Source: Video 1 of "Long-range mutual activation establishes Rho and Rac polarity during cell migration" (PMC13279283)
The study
The authors use light-controlled proteins, mechanical perturbations and modelling to ask how the front regulator Rac and the back regulator Rho are positioned in cells that migrate. Much of the work uses neutrophil-like HL-60 cells (a human cell line) that are unpolarized at the start.

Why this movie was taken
It is a test of the optogenetic tool. The cells carry opto-PI3K (labelled Opto-Rac), designed so that blue light recruits PI3K to the lit part of the plasma membrane in order to act on Rac. In the Methods, light is applied to a chosen spot of about 2 µm radius for 90 s; when and where it is applied in each cell here is not stated. The red signal is Pak-PBD-mCherry, a biosensor that binds active Rac, shown on a white background (darker red means more signal). Time-lapse confocal images; eight panels (two rows of four, dashed dividers), apparently one cell each. The printed clock runs from 0 to 390 s; the frame interval is not stated. Scale bar 10 µm.

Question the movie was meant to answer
Does the Rac biosensor signal change when light is applied to part of the cell, and if so where and when?

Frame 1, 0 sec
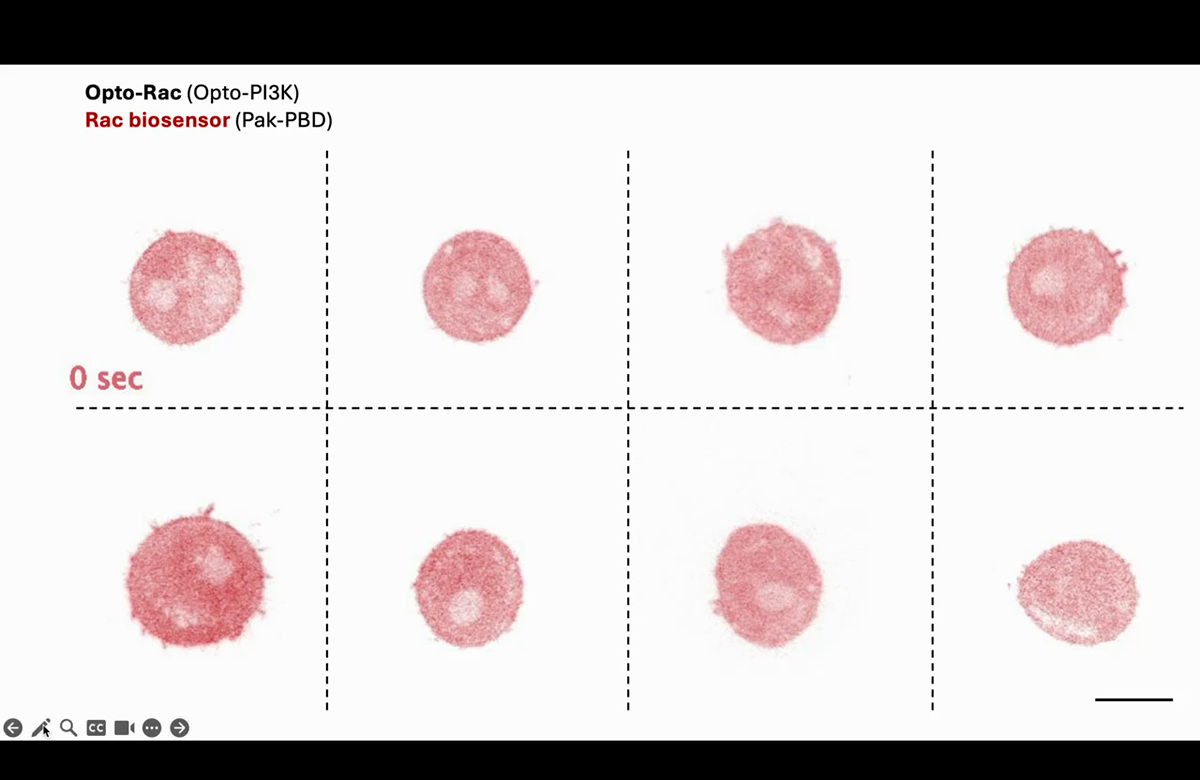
These neutrophil-like HL-60 cells carry a switchable input to their front-forming machinery. In neutrophils, PI3K makes the lipid PIP3 at the plasma membrane. PIP3 helps recruit exchange factors that load Rac with GTP, and active Rac drives branched actin assembly through the WAVE complex and Arp2/3, pushing out a leading edge. Opto-PI3K should start this chain wherever blue light draws PI3K to the membrane, so the experiment asks whether local PI3K is enough to raise Rac activity there, and how tightly that rise is confined. Pak-PBD-mCherry reports it by moving from cytosol to membrane where it binds active Rac, although this domain can also bind active Cdc42.

At the start the cells are unpolarized: they are roughly round, about 14 µm or more across, with no broad lamellipod or tapered rear. The biosensor fills the cytoplasm and is only weakly enriched at the rim, as expected if Rac activity is low and has no dominant site. Paler interior areas are probably nuclear lobes or vacuoles that contain less sensor. Short spikes and small ruffles, clustered on one side in the last top-row cell, suggest some spontaneous actin activity. The darker lower-left cell probably expresses more sensor, so each cell is best compared with its own baseline.

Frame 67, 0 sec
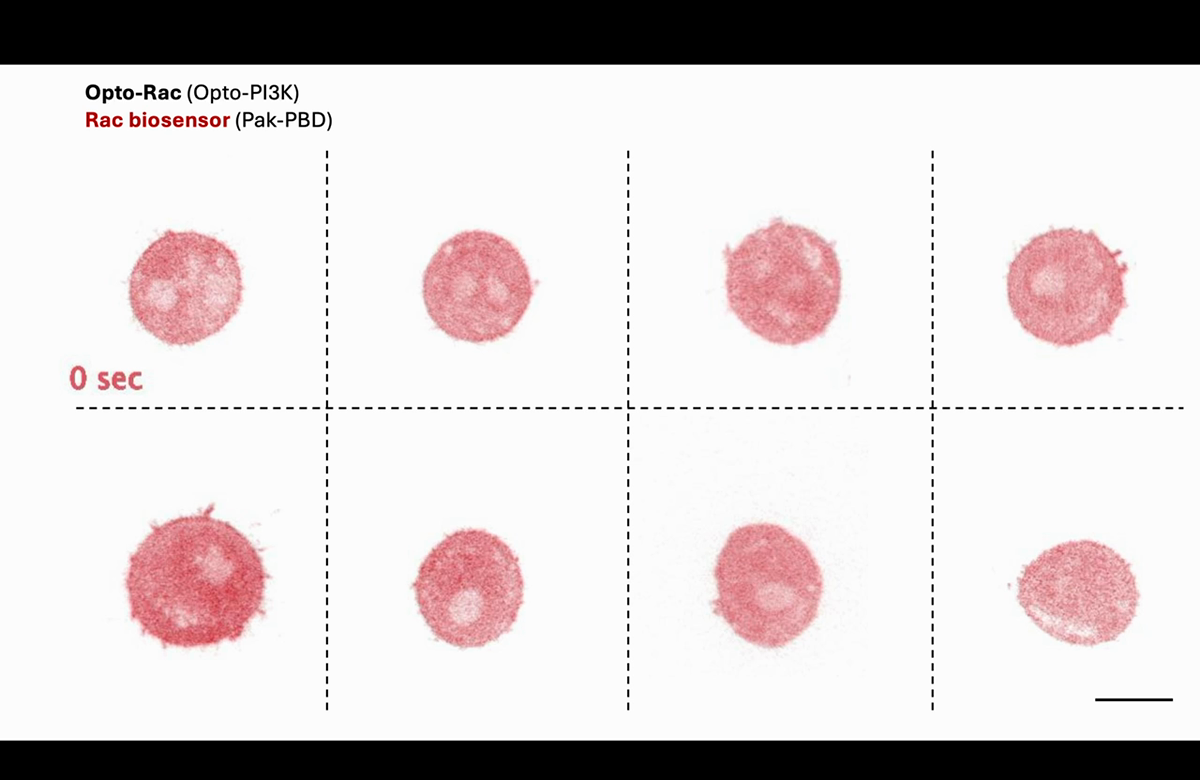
The cells have not changed: the clock still reads 0 sec, and every outline, spike and pale interior area is where it was, so this is the same unpolarized baseline held on screen. Pak-PBD looks slightly darker over whole cells, but with no time elapsed and no shift from cytosol to rim, this is a display effect and not Rac activation.

The baseline does set the test for what follows. Because the sensor is a binding domain that relocates, real Rac activation should appear as enrichment along one stretch of membrane, perhaps with some loss from the cytosol, and not as a uniform darkening. The spikes and small ruffles already hold sensor, but thin, folded membrane can concentrate signal without more active Rac, so a convincing response would need to exceed these pre-existing patches.

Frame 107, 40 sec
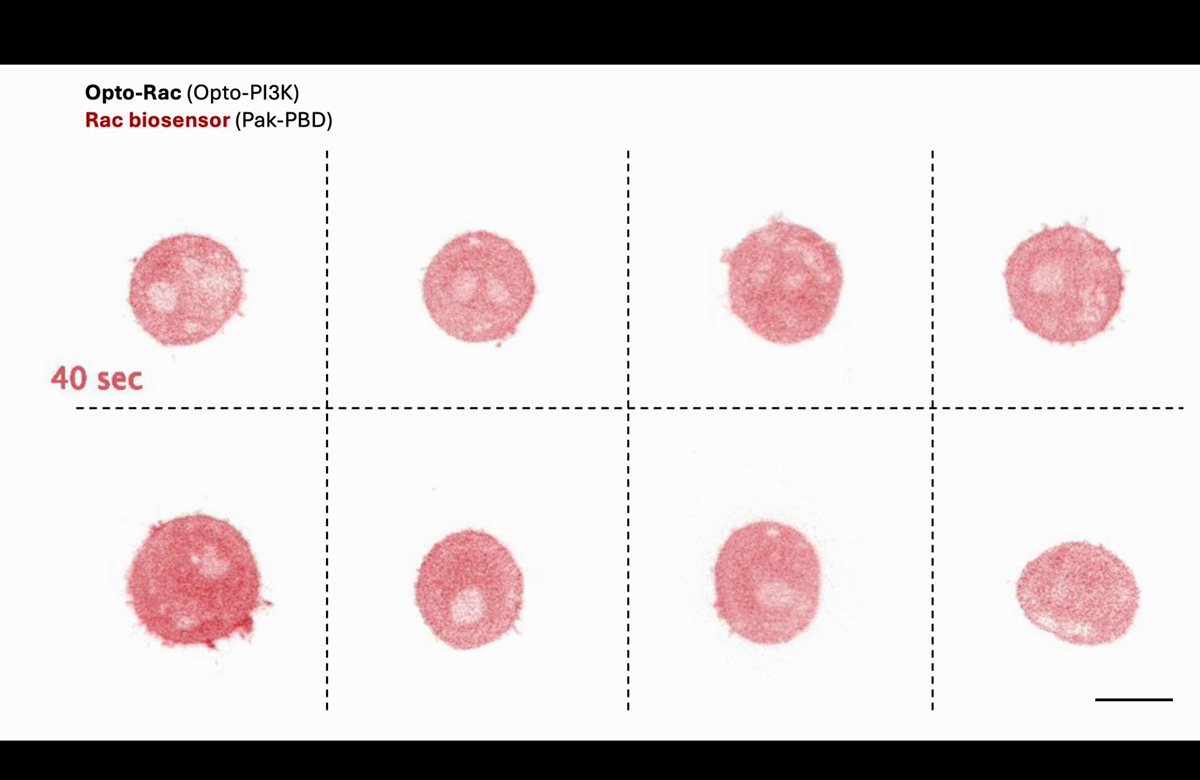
The cells are still unpolarized, and their surface activity is short-lived: over 40 s they turn over spikes and small ruffles without committing to a front. The cluster at one side of the last top-row cell has shrunk, leaving short spikes around more of its rim. The large lower-left cell loses its top spike, while a sensor-rich tuft on its lower right side appears by 10 s, weakens, then is prominent again at 40 s. These patches probably reflect brief bursts of actin assembly that die out before positive feedback can stabilize them, though thin projections moving through the confocal plane would look similar.

No cell shows Pak-PBD steadily building along a broad stretch of membrane, and the cytosol keeps most of the sensor. Rac therefore has no lasting dominant site yet. Because the light timing is not given, this could be a pre-stimulus baseline or a response too early to detect. The lower-left tuft is worth following, but its on-off behaviour does not yet distinguish it from spontaneous ruffling.

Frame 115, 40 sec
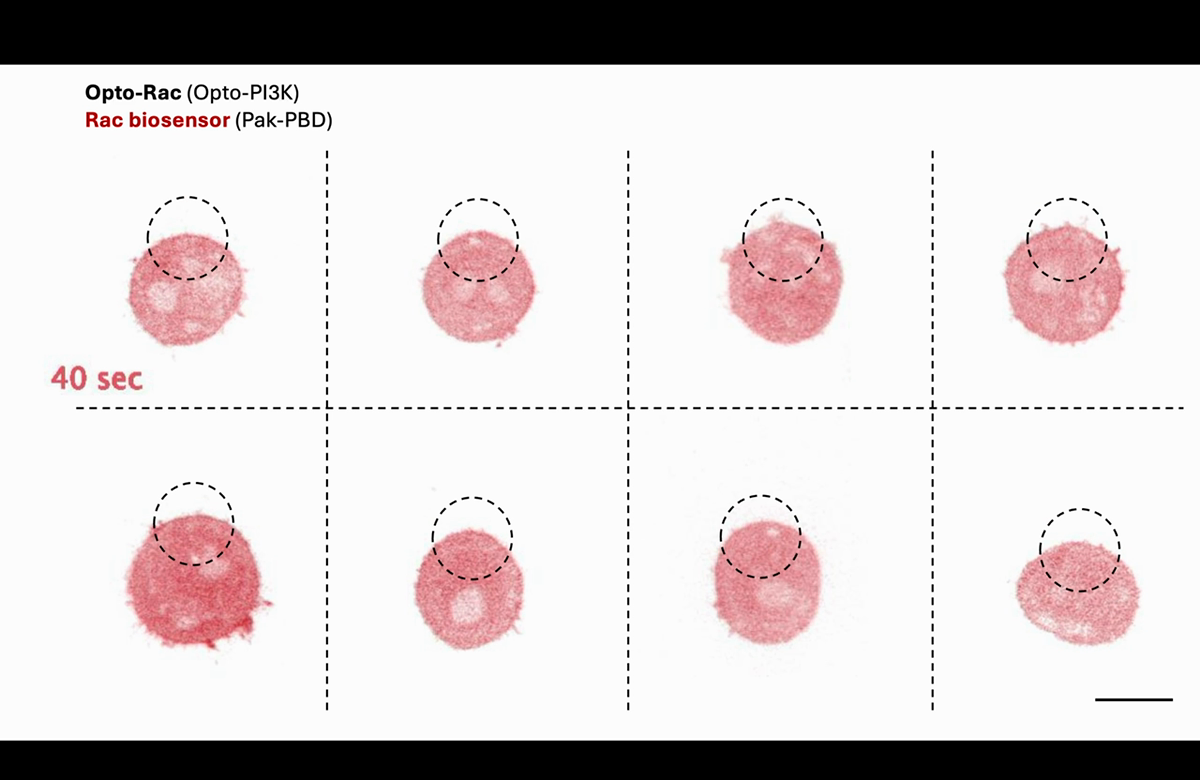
The cells have not changed, since the clock still reads 40 sec and every spike and ruffle is where it was. What is new is a dashed circle over one edge of each cell, probably marking where blue light will draw opto-PI3K to the membrane. If so, the first 40 s were the unpolarized baseline, and the spontaneous activity arose without local PI3K input. Pak-PBD is not yet enriched along the circled membrane.

The circle makes the test spatial: sensor should build on the membrane inside it, while the opposite side serves as each cell's own control. The lower-left cell's sensor-rich tuft lies far from its circle, which favours spontaneous ruffling. The third top-row cell already has small ruffles inside its circle, so only a rise above these would count. The circles are about 5 µm in radius, wider than the roughly 2 µm spot in the Methods, so they may not trace the exact lit area.

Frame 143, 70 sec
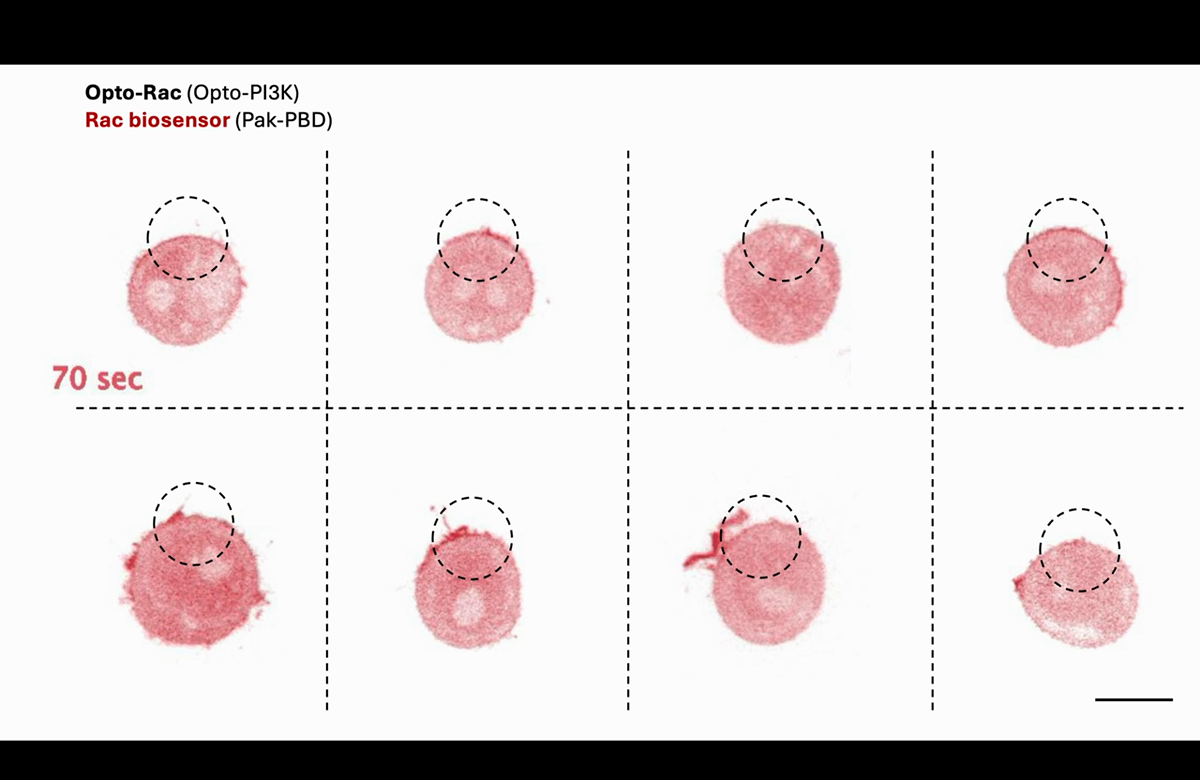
Several cells now raise Rac activity at or near the circled membrane, the first change that stands above spontaneous ruffling. Between 60 and 70 s, Pak-PBD forms a thin cortical arc inside the circle in the second and fourth top-row cells and gathers in dense folds in the second lower cell. Rac activation through PIP3-sensitive exchange factors is the likely cause, with actin assembly beginning to fold the membrane outward.

Confinement is loose. The third lower cell builds a flank patch just outside its circle from 50 s, which becomes a branched, sensor-rich protrusion spanning the circle's edge by 70 s. The last lower cell gains a patch outside its circle, and the fourth top-row cell also brightens along its side. PIP3 or active Rac may spread, or the input may amplify spontaneous sites nearby. The first and third top-row cells show no clear rise, so responses are unsynchronized. Folded membrane probably exaggerates the densest signals, but not so readily the smooth arcs.

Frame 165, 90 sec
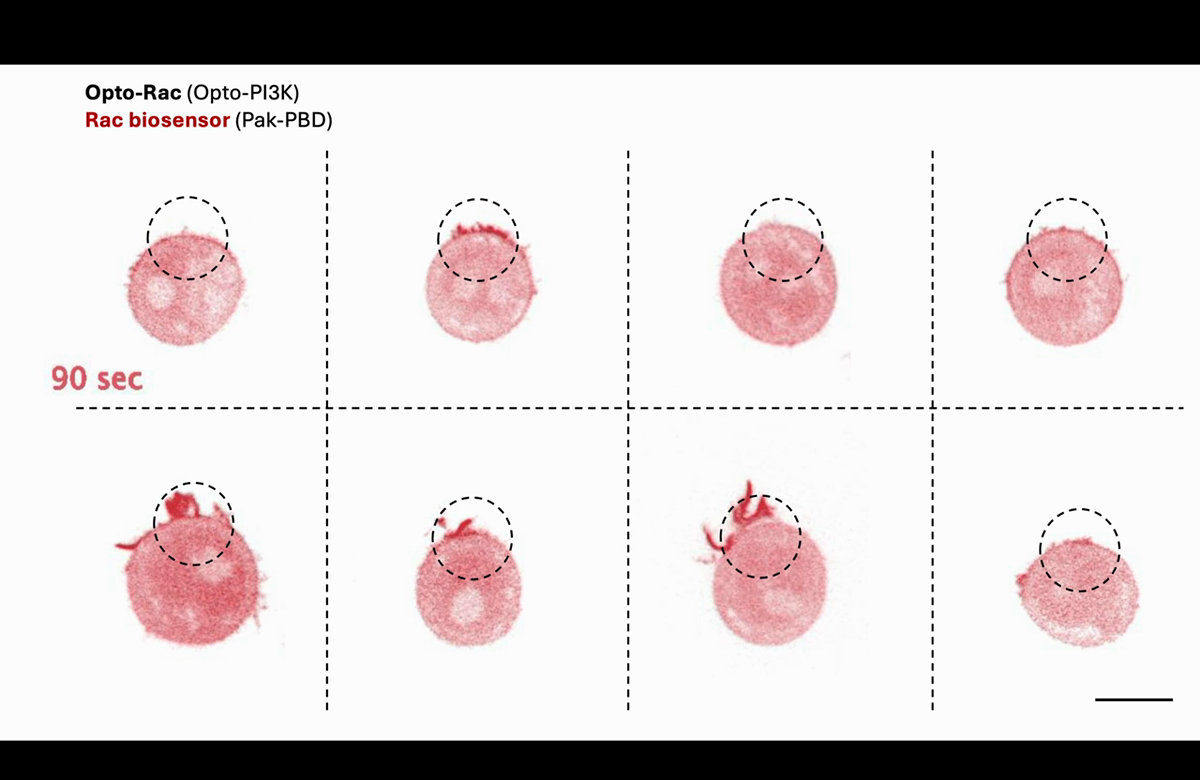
Active Rac is now driving real protrusion at the circled membrane in the strongest responders. In the second top-row cell, Pak-PBD spreads from a short arc along more of the circled edge by 80 s, then that edge becomes a jagged, sensor-rich ruffle by 90 s. This order suggests that Rac activation precedes most of the membrane folding, probably through WAVE and Arp2/3. The lower-left cell changes faster, turning a spike into a dense ruffle between 80 and 90 s.

The third lower cell shifts its activity toward the circle: its flank arm shortens while ruffles inside grow. The input may be favouring the new site in a competition for shared front components, but ruffle turnover could look the same. Confinement remains imperfect, as the lower-left cell also extends a projection outside its circle.

Two cells respond more quietly. The fourth top-row cell keeps a thin, slightly enriched arc on the circled edge without pushing out a ruffle, and the last lower cell gains a similar faint arc inside its circle by 80 s. Such smooth rims are the hardest to explain by folding, so they probably show modest Rac activation that has not yet triggered much protrusion. The first and third top-row cells still show no clear response.

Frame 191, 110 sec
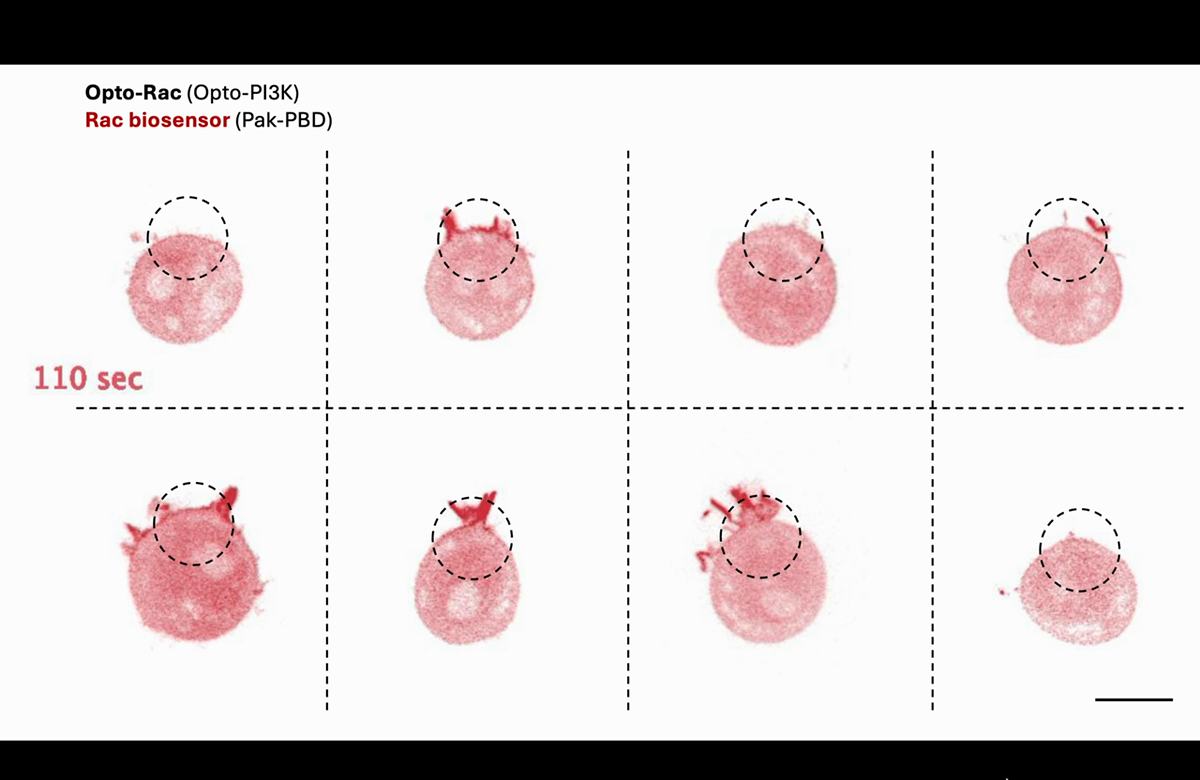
The responding cells keep Rac active around the circled membrane, but the active sites inside that region are mobile. In the second top-row cell, the continuous ruffle becomes two sensor-rich projections near the circle's edges, with a thinner band between them. The lower-left cell does much the same: its central ruffle breaks into several folds by 100 s, and by 110 s the densest projection is at one edge. The fourth top-row cell also raises a projection at the circle's edge, so its thin arc has progressed to protrusion.

Actin-dependent inhibition may locally switch off WAVE and push activity sideways, as reported for neutrophil WAVE waves. HL-60 cells also have a local Rac inhibitor that works without actin (PMC10553818), which could do the same. Folds leaving the confocal plane could look similar.

The second lower cell instead widens one spike into a fan within its circle, and the third keeps dense ruffles there plus flank remnants. The last lower cell's faint inside arc sharpens into a small peak at 100 s, then mostly fades. The first and third top-row cells remain weak, with only faint folds.

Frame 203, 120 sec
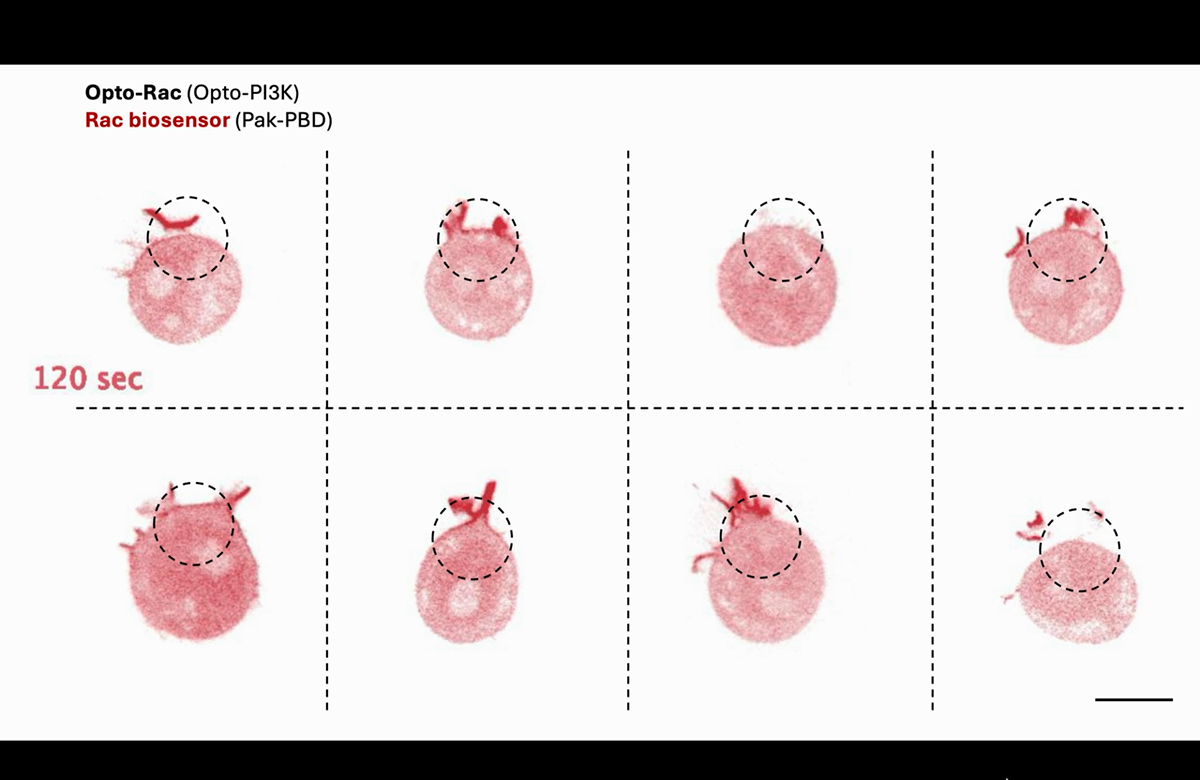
Local PI3K input has now recruited late responders. The first top-row cell, nearly silent until 110 s, holds a sensor-rich curved sheet over the circled edge by 120 s. The fourth replaces its edge projection with a dense ruffle inside the circle, plus a small arm outside it. The last lower cell also gains protrusions, but the stronger ones lie outside its circle, so confinement is still loose.

Several of these sheets look separate from the cell body, although they are probably ruffles joined to it above or below the confocal plane. Their abrupt arrival may therefore reflect sheets sweeping into view, and the earlier "silent" cells may have been active out of plane.

Responses keep remodelling: the lower-left cell's dense fold thins to spikes beside a flatter edge and its opposite-flank spikes vanish, while the second lower cell's fan lengthens into a longer arm and a folded lobe. Only the third top-row cell still lacks a clear response.

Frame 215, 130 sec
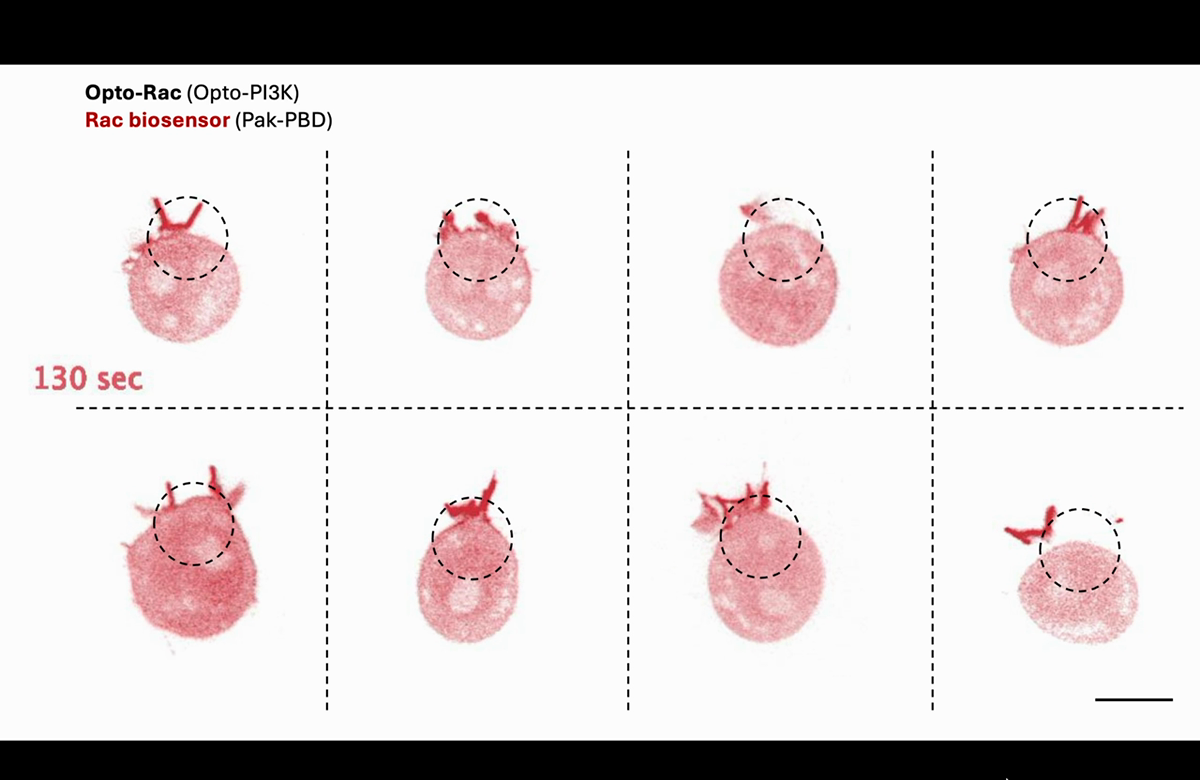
All eight cells have now raised Rac activity on or beside the circled side. The last holdout, the third top-row cell, grows a small sheet across its circle's edge where there was only a faint haze at 120 s. Its Pak-PBD signal is modest, so this is a weak response.

Elsewhere the protrusions rebuild within 10 s, as expected if fast actin turnover keeps reshaping Rac-rich membrane. The first top-row cell's apparently detached sheet becomes two arms rooted on the circled edge, and the fourth's ruffle becomes spikes joined to the body. Both support the idea that such sheets were attached out of plane. The last lower cell's pieces also join, but still outside its circle.

Confinement varies: the fourth top-row cell's outside arm shrinks to a low flank patch, while the third lower cell spreads a fan beyond its circle. The opposite sides stay quiet. Most bodies are still round, but the lower-left cell's circled edge now bulges about 2 to 3 µm beyond its pre-light position and the second lower cell narrows toward its fan, so cytoplasm is starting to follow the Rac-rich membrane. If light began near 40 s and lasted 90 s, it would end about now.

